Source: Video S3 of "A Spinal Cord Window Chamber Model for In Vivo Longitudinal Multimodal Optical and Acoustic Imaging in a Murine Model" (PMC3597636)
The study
The authors implant a window chamber over the exposed spinal cord (L2–L3) of mice and test several optical and acoustic imaging methods through it in living, anaesthetised animals.

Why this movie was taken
To try photoacoustic measurement of haemoglobin oxygen saturation (sO2) while inhaled oxygen is changed. The mouse (strain not stated for this movie) has a polycarbonate chamber, with the glass coverslip removed and coupling gel applied. Left: greyscale ultrasound cross-section showing the chamber outline and the artificial dura covering the cord; the yellow rectangle is the photoacoustic area. Right: photoacoustic sO2 map of the cord vasculature (750 and 850 nm light); colour bar 0% (dark blue) through white to 100% (red), relative. The cyan outline in both panels is the measured region (3.459 mm2), with its mean sO2 printed above. Depth scale in mm, 40 MHz transducer. The gas, with 2% isoflurane, is 100% oxygen, except 7% oxygen for 1 minute (frames 58–103 of 248). No elapsed-time clock; the frame counter is at the bottom.

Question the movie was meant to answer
Does the sO2 signal in the cord change with inhaled oxygen, and if so when, where and by how much?

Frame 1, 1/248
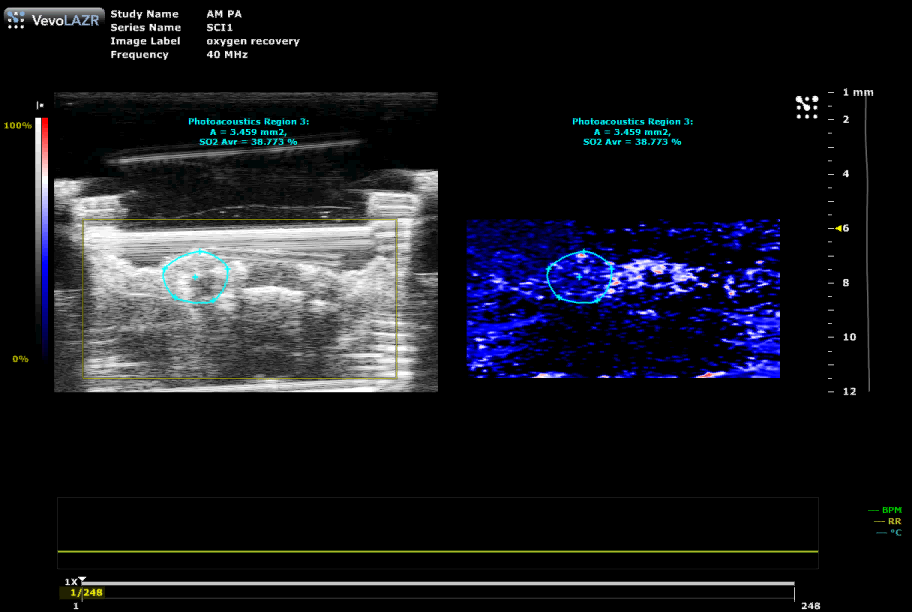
The cord of a living, anaesthetised mouse is being supplied with blood while it breathes 100% oxygen, and the experiment asks how closely haemoglobin in its vessels follows the inhaled gas. Arterial vessels feed a dense capillary bed, neurons and glia draw oxygen from it, and veins carry the more deoxygenated blood away. Deoxyhaemoglobin absorbs more strongly at 750 nm and oxyhaemoglobin at 850 nm, so the ratio of the two photoacoustic signals reports the balance between delivery and consumption. One minute of 7% oxygen should lower arterial saturation; from other work, mouse haemoglobin has a fairly low oxygen affinity, so it should unload readily.

At this baseline the measured region averages 38.8%, with mostly low values and one highly saturated spot near its dorsal surface. A larger high-sO2 vessel cluster lies immediately beside it at the same depth. The cluster outlines an oval, weakly echoing profile about 2 mm wide that rests on a strong, shadowing reflector, the look expected of cord above vertebral bone. It may therefore be the cord's own surface and inner vessels, with the measured region partly on neighbouring tissue; the frames do not settle this. The low mean need not indicate hypoxia: the scale is relative, and the region mixes arterial, capillary and venous blood with weak-signal pixels. What matters next is the change from this starting value.

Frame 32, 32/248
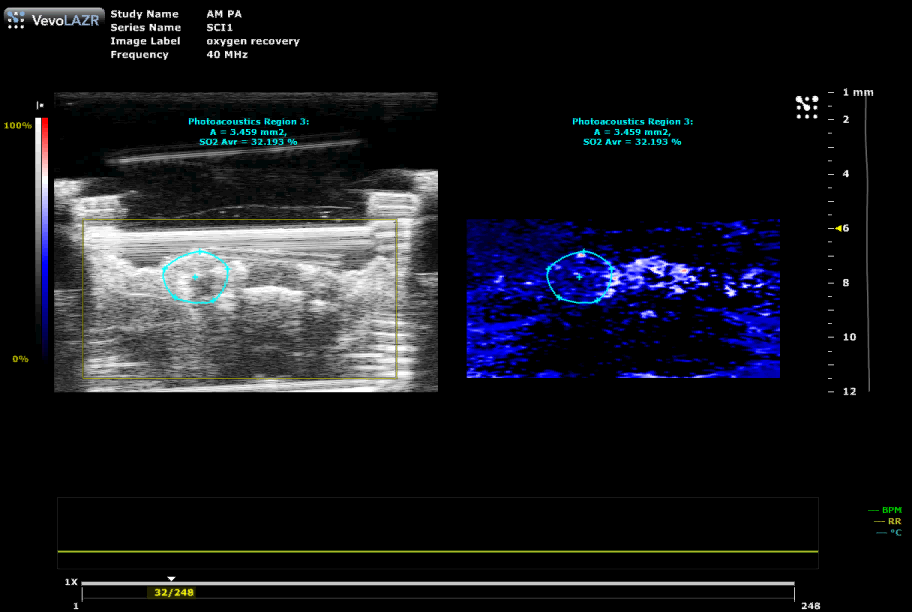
The mouse is still breathing 100% oxygen, so the fall in the measured region's mean sO2 from 38.8% to 32.2% is not a response to hypoxia. Nor is it a steady decline: the mean drops to 30.4% by about 18 s, swings up to 36.9% and back to 32.5%, climbs to 40.5% and is back at 32.2% roughly 6–7 s later, taking 46 frames as one minute. The baseline is therefore better treated as a band of about 30–40% than as the single starting value in my first note.

Vasomotion, or small changes in flow with breathing and anaesthesia, could shift the arterial-venous balance this way. However, signal in the tissue on the other side of the region rises and falls with the vessels, and even the faint signal over the artificial dura, which holds no blood, strengthens at the 40.5% peak. That points more to a shared cause, probably pulse-to-pulse laser variation. The spatial pattern holds: the neighbouring vessel cluster and the dorsal spot remain the most saturated. A true hypoxic response must fall below this band and stay there.

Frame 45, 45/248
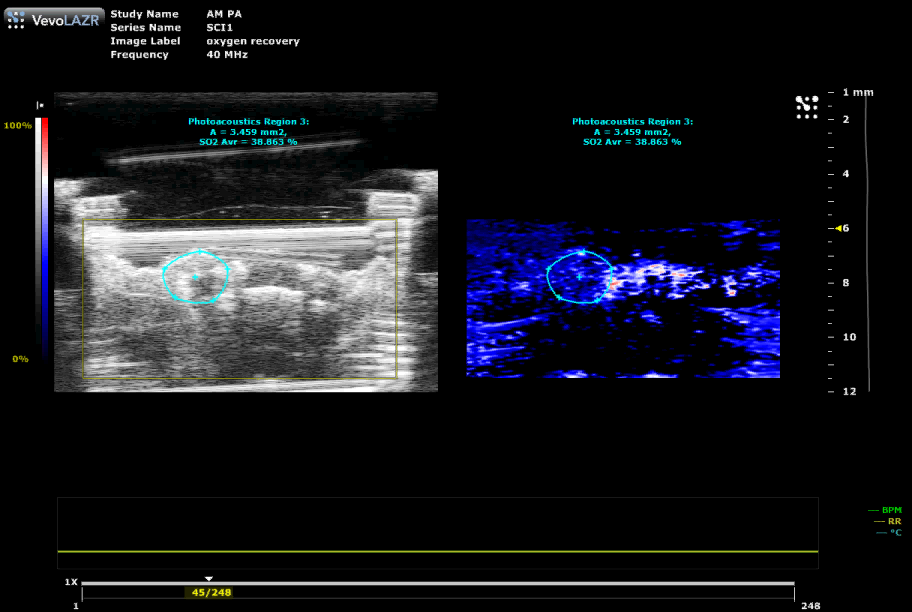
The cord is still supplied by blood from a mouse breathing 100% oxygen, and its measured saturation keeps fluctuating without a sustained trend. The regional mean dips to 31.0%, rises to 43.3%, falls to 33.3% and climbs again to 38.9%, which widens the baseline band in my last note to about 30–43%.

The two troughs are about 13 s apart, slow enough to fit vasomotion, in which arteriolar smooth muscle rhythmically alters flow. One cycle cannot establish a rhythm, though, and breathing sampled too slowly could look similar. Signal at the deep edge, beside the measured region and over the bloodless artificial dura strengthens near the peak, so a shared measurement cause remains more likely.

The vessels do not all change in step: the neighbouring cluster is now highly saturated while the dorsal spot is weaker than at the peak. Local flow differences could explain this, or noise in a small, poorly resolved vessel. With hypoxia about 17 s away, a brief dip will not be convincing evidence of desaturation.

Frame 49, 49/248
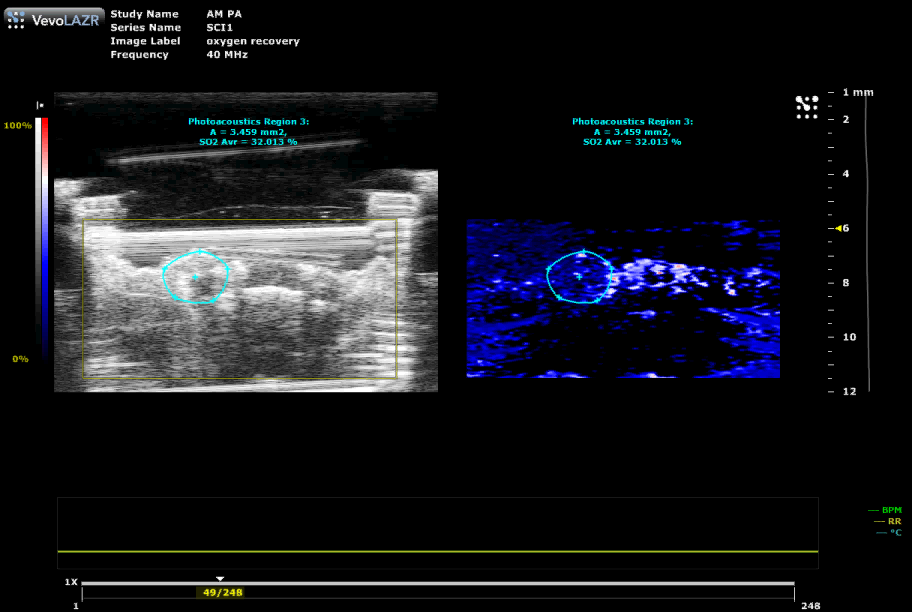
The cord's measured saturation swings down again while the mouse still breathes 100% oxygen, so this too is a spontaneous fluctuation and not hypoxia. The regional mean peaks at 39.7% and then falls faster with each frame to 32.0%, about 4 s later, within the 30–43% baseline band.

The neighbouring vessel cluster loses almost half of its highest values but stays the most saturated area, while the small dorsal spot holds steady or strengthens slightly. Blood crosses capillaries in about a second in other work, so brief arteriolar constriction could let tissue extract more oxygen from each red cell this quickly. However, the signal beside the measured region and over the bloodless artificial dura dims too, again favouring a shared measurement cause; the dorsal spot suggests that small local differences are superimposed.

The mean is still falling with hypoxia about 12 s away, so the onset of any true desaturation could be hard to separate from this swing.

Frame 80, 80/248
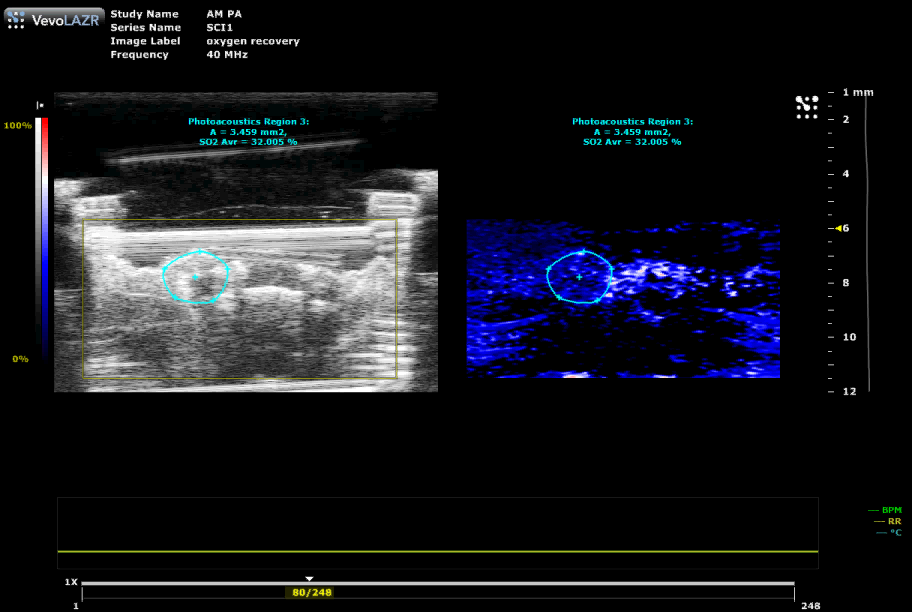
The cord's vessels may be starting to desaturate: the mouse has now breathed 7% oxygen for about 29 s, but the regional mean does not yet prove it. The baseline swings on before the gas changes, rebounding to 37.0% and falling again to 30.3–30.9% just before the switch. In hypoxia the mean holds near 33%, reaches 35.2% at about 8 s, dips to 29.1% at about 20 s and returns to 32.0%, leaving the 30–43% band for only about 5 s.

The neighbouring cluster is more suggestive. From about 23 s it settles below its own steadier baseline, losing its high values and dimming, while the dorsal spot also fades by the end. Meanwhile the deep edge brightens, so a uniform measurement drift no longer explains everything.

A single frame before the switch shows the tissue displaced about a quarter of a millimetre away from the window and back, probably a breath. The tissue is otherwise still, so motion does not explain the dimming.

A lag is plausible as oxygen washes from tubing and lungs before less saturated arterial blood reaches the cord. Hypoxic vasodilation, known from other work, could partly sustain delivery, but flow is not measured here.

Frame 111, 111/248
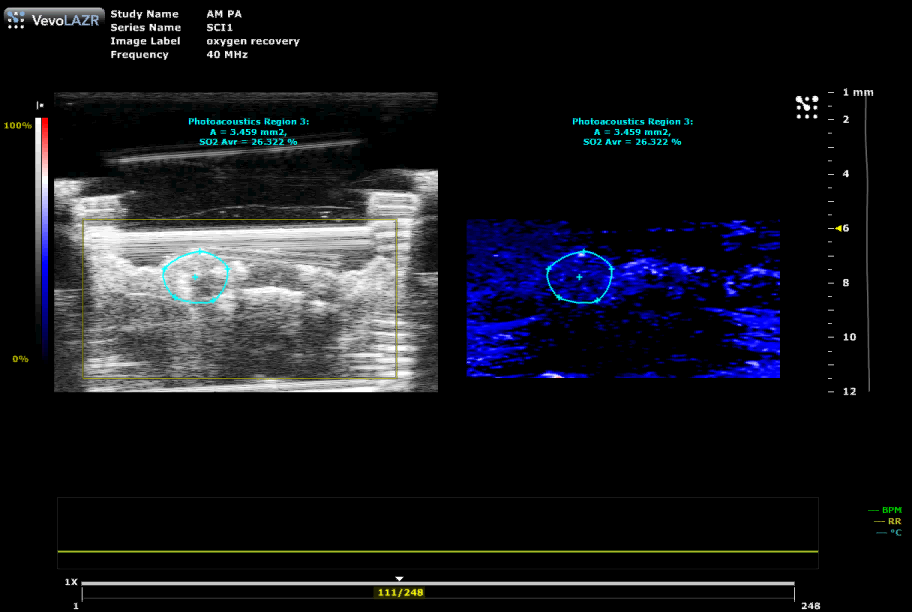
The cord's blood is now desaturating convincingly: the regional mean leaves the 30–43% baseline band about 35 s into 7% oxygen and, apart from one frame at 30.7%, stays below it. It falls from 32.0% to 26.6% at about 40 s, rebounds to 30.7% and holds near 29%, then reaches 24.7% just after the gas is switched back and ends at 26.3%. At 7% oxygen, alveolar oxygen pressure probably lies on the steep part of mouse haemoglobin's dissociation curve, so red cells leave the lungs only partly loaded while the cord keeps extracting oxygen.

The neighbouring vessel cluster falls progressively, by about a third, and loses nearly all its high values, while the deep lateral signal does not fall. That favours real desaturation over a shared measurement drift. Three single-frame tissue displacements of about a tenth of a millimetre, probably breaths, leave the mean within a point of its neighbours. The dorsal spot regains strength, so its fading in my last note was not sustained; it may be a poorly resolved vessel or a non-blood absorber.

The mouse has been back on 100% oxygen for about 10 s, yet the cord shows no recovery. Gas washout, lung refilling and transit of desaturated blood probably account for this lag.

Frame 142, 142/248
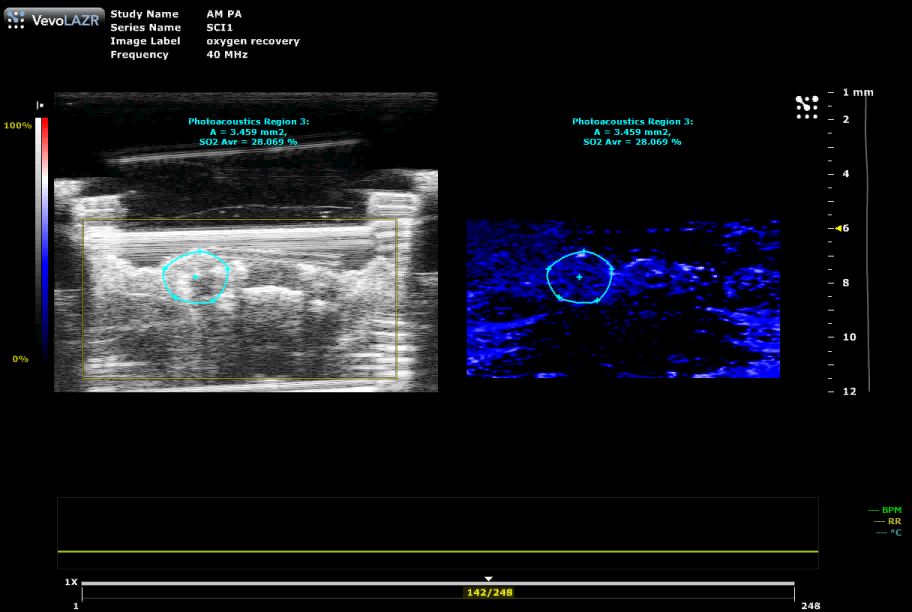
The cord's blood keeps losing oxygen after 100% oxygen returns, and only then begins what is probably reoxygenation. The regional mean falls from 28.3% to 19.9% about 23 s after the switch, jumps to 29.5% within three frames, and falls again to the lowest value, 19.4%, at about 37 s. It then lingers at 23–24%, climbs to 30.1% and ends at 28.1%. At its lowest it is a little over half the baseline average of 35%.

The brief jump is probably not reoxygenation: the signal over the bloodless artificial dura and in lateral tissue jumps with it. The neighbouring vessel cluster shows a smoother course, sinking to less than half its baseline and then brightening, though few high values return. Its thin dorsal edge dims least, perhaps a superficial vessel with better-loaded blood. The dorsal spot dims by about a fifth in this phase, so it partly follows the blood. No large tissue displacement occurs, so motion does not cause the trough.

Desaturation and recovery both lag the gas by roughly half a minute. Circulation takes only seconds in mice, so transit contributes less than my last note implied; slow gas exchange in the tubing and airway is likelier. Reduced cord flow after hypoxia under isoflurane could deepen the trough.

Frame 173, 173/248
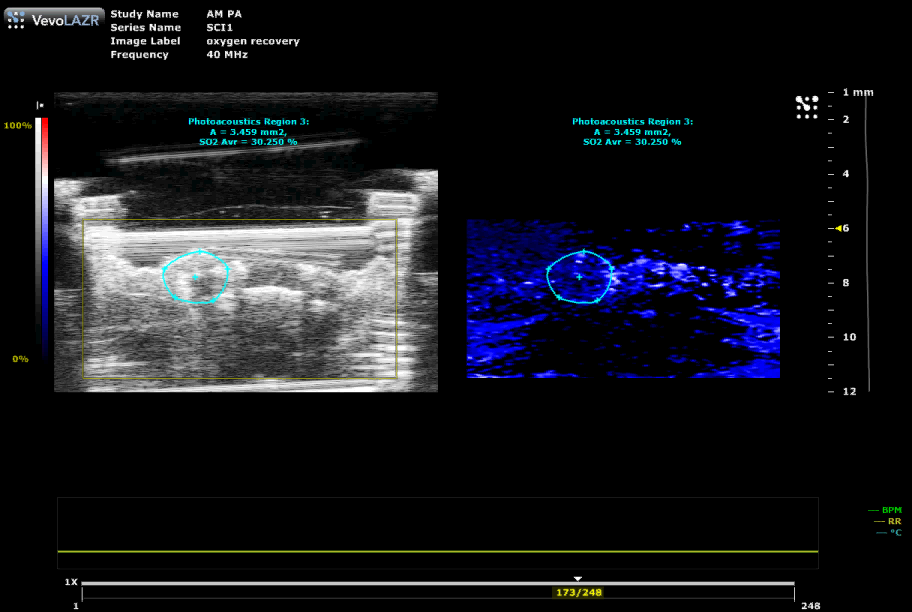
The cord's blood has reoxygenated most of the way and then levels off, which supports the recovery I called probable in my last note. The regional mean wavers between 25.6% and 29.7%, re-enters the baseline band about 67 s after 100% oxygen returned and peaks at 32.8%. It dips to 28.2%, returns to 33.3% at about 82 s and ends at 30.3%. It therefore regains only the lower edge of the 30–43% baseline band.

The neighbouring vessel cluster brightens in steps and gains more points than the measured region, but it had fallen further. By the second half of this interval it has regained only about half of its loss, against about two thirds in the measured region. Its high values return in bursts and then fade, so it does not clearly lead the recovery. A single-frame displacement of the tissue by about a tenth of a millimetre, probably a breath, leaves no lasting change.

Hypoxic vasodilation that outlasted the stimulus could have carried saturation above baseline, but the measured region shows no such overshoot. Incomplete recovery could reflect reduced flow under isoflurane or continued high oxygen extraction, though baseline-sized fluctuations could account for the small shortfall.

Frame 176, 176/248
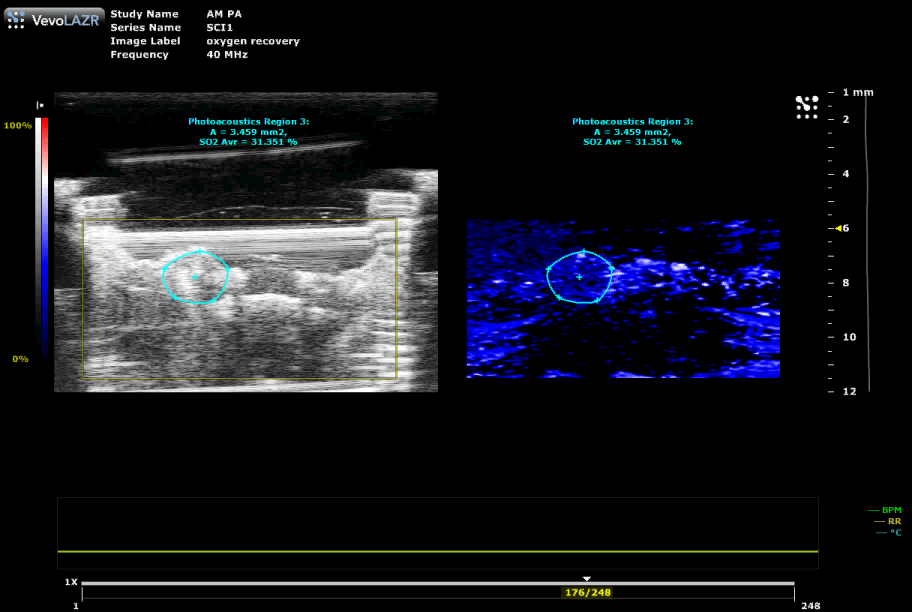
The cord's blood shows no further net reoxygenation about 95 s after 100% oxygen returned. The regional mean stays between 29.8% and 31.4% over roughly 4 s, so oxygen delivery and extraction appear close to balance near the lower edge of the baseline band. The final 1.5-point rise is no larger than ordinary fluctuation, and the neighbouring cluster and the deep edge strengthen with it, which suggests a shared measurement cause.

That rise coincides with tissue movement: the strong reflector beneath the cluster, probably vertebral bone, shifts about a quarter of a millimetre away from the window and the tissue above it changes in echo texture, while the chamber rim and artificial dura stay put. This is probably a breath, since chest movement can reach the lumbar spine under isoflurane, and it matches the earlier single-frame displacements. The saturation map keeps its pattern through the movement. Earlier displacements also left the mean close to its neighbours, so breathing motion explains little of the frame-to-frame swings and none of the sustained fall and recovery.

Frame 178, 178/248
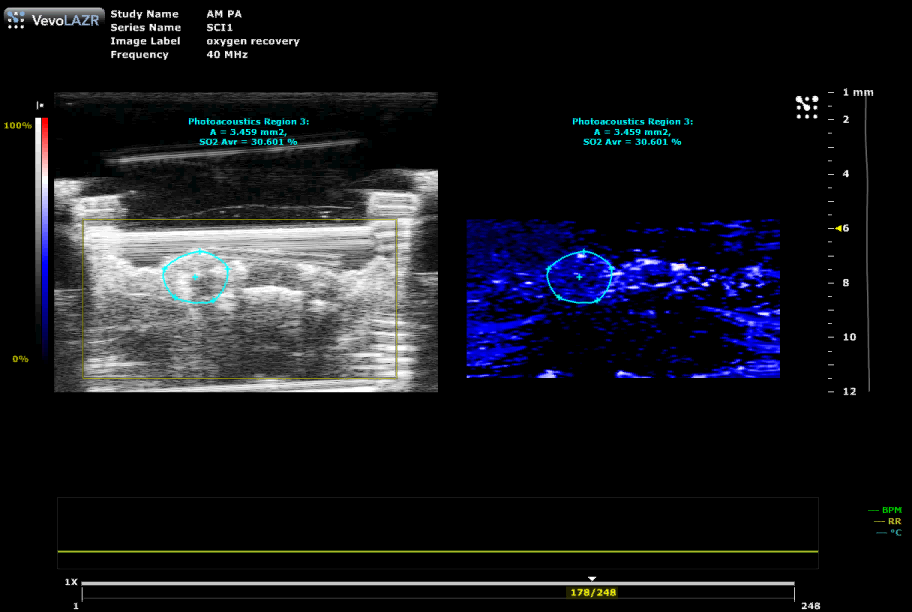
The cord and the tissue beside it spring back after the brief displacement in my last note, which fits a breath passing through the lumbar spine. By the next frame, about 1.3 s later, the strongly reflecting tissue has risen about a quarter of a millimetre and the cord has regained its earlier echo texture, and both then hold still. Frames this far apart probably catch only occasional breaths, so the respiratory rate cannot be read from them.

Oxygenation shows no real change about 98 s after 100% oxygen returned. The regional mean slips only from 31.4% to 31.1% as the tissue returns, then to 30.6% while it is still, so the return of the tissue barely affects the measurement.

The neighbouring vessel cluster gains some high values while the deep edge holds steady and the mean slips. A local gain in well-oxygenated blood there is possible, but two frames are too few to show further arterial recovery.

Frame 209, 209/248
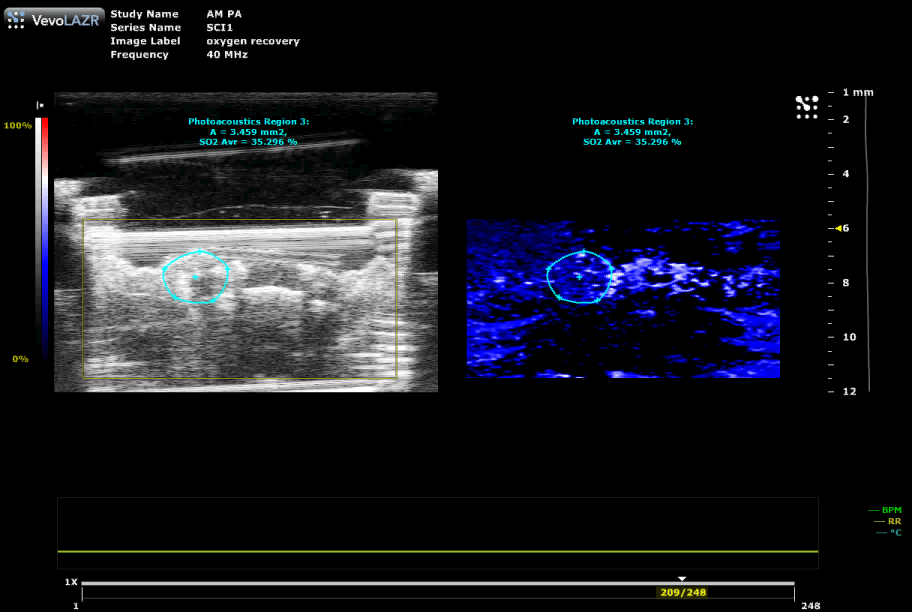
The cord's blood stays at the lower edge of its baseline range and then swings briefly higher, about 98–138 s after 100% oxygen was restored. The regional mean rises from 30.6% to 33.0%, holds at 31–33.5%, dips to 29.7% at about 121 s, climbs to 38.6% at about 132 s and settles to 35.3%. The climb is no larger than a baseline swing, so it does not by itself prove a second stage of recovery.

The neighbouring vessel cluster gains steadily more high values across the interval and is most saturated around the 38.6% peak. This fits well-loaded arterial blood arriving while venous and capillary blood catches up. Faint signal over the bloodless artificial dura rises a little at the same time, so part of that peak is probably measurement variation. An earlier brightening of the cluster came with a flare at the deep edge and is weaker evidence still.

Single-frame displacements, probably breaths, recur three times, once at the peak; the mean was already climbing before that one, so the breath did not cause it. Late refilling of oxygen stores or a slow return of vascular tone could raise saturation this late, but neither is measured here.

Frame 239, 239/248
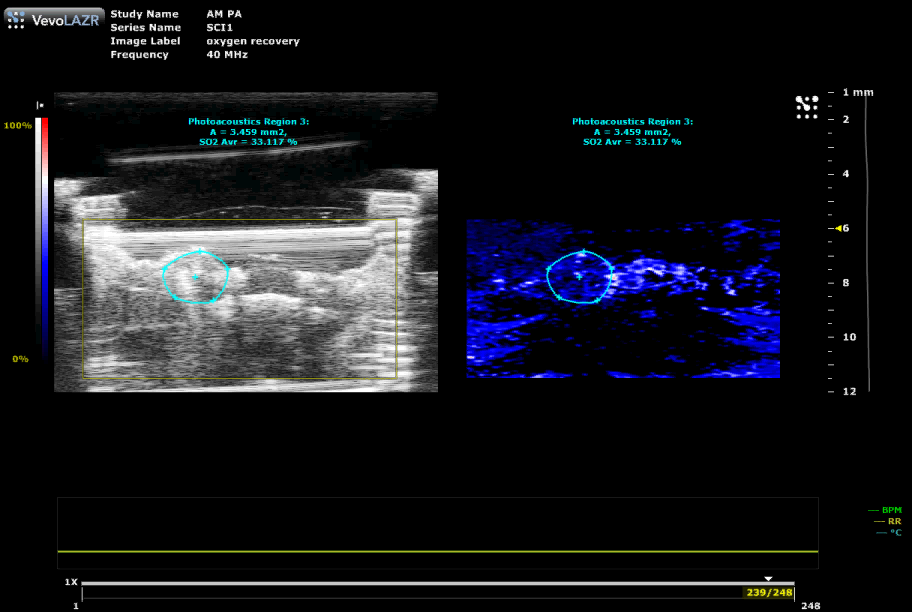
The cord's blood has settled into a fluctuating plateau about 138–177 s after 100% oxygen returned, with delivery and extraction roughly balanced again. The regional mean drops to 29.3%, rebounds sharply to 41.4% at about 154 s, and then swings between 30.5% and 36.2%. These swings resemble those before hypoxia, and none approaches the trough. The values centre near 33%, slightly below the baseline average of 35%, but the rebound reaches the earlier 40–43% peaks, so recovery into the baseline range is supported. Slightly reduced flow under isoflurane could explain the small difference, but so could measurement variation.

The 41.4% peak is not good evidence of a hyperaemic overshoot. It lasts only a few frames, and signal in lateral tissue and over the bloodless artificial dura brightens with it, again suggesting a shared measurement cause. The dorsal spot is also strong at this peak. The neighbouring cluster is most saturated slightly later, when the deep edge flares too.

Two more single-frame displacements of about a fifth to a quarter of a millimetre, the second in the final frame, occur while the chamber holds still and strengthen the case for breathing. The mean moves only about a point, so they are not evidence of deoxygenation.

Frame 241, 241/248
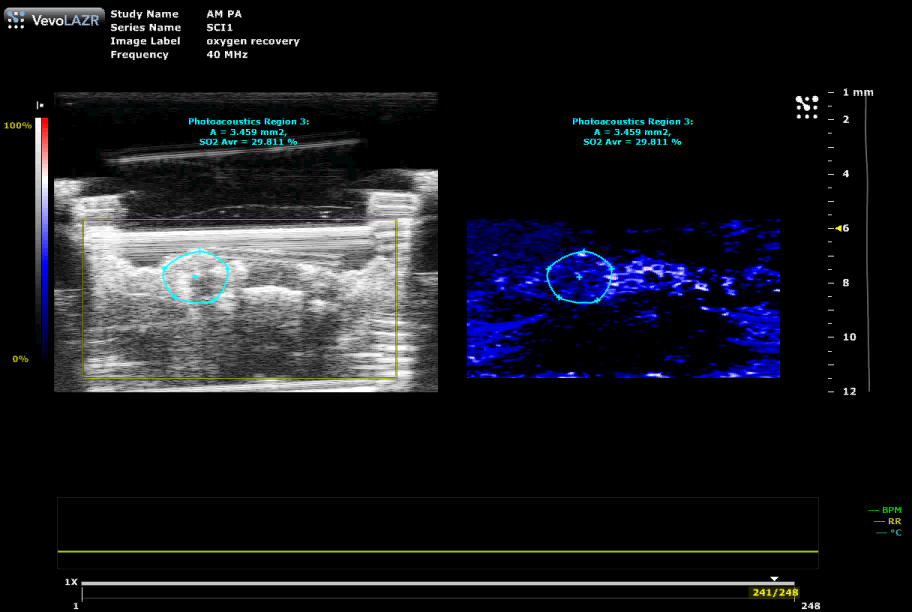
The cord and the tissue beside it rebound after this latest displacement just as they did after the earlier ones. The strongly reflecting tissue rises about a quarter of a millimetre and the cord's echo texture returns within one frame (about 1.3 s), then both hold still. This brief, reversible movement beneath a stationary artificial dura, repeated at irregular intervals, fits occasional breaths caught by sparse sampling, though a twitch under light anaesthesia could look similar.

The regional mean slips from 33.1% to 32.1% during the rebound, then to 29.8% once the tissue is still, so displacement alone does not explain the larger step. About 180 s after 100% oxygen returned, renewed arterial desaturation is unlikely: the neighbouring vessel cluster keeps its high values next to the measured region. A local dip in flow is possible, but the change is smaller than earlier baseline swings. The value sits just below the 30–43% band, so it needs to persist before it counts as a loss of recovery.

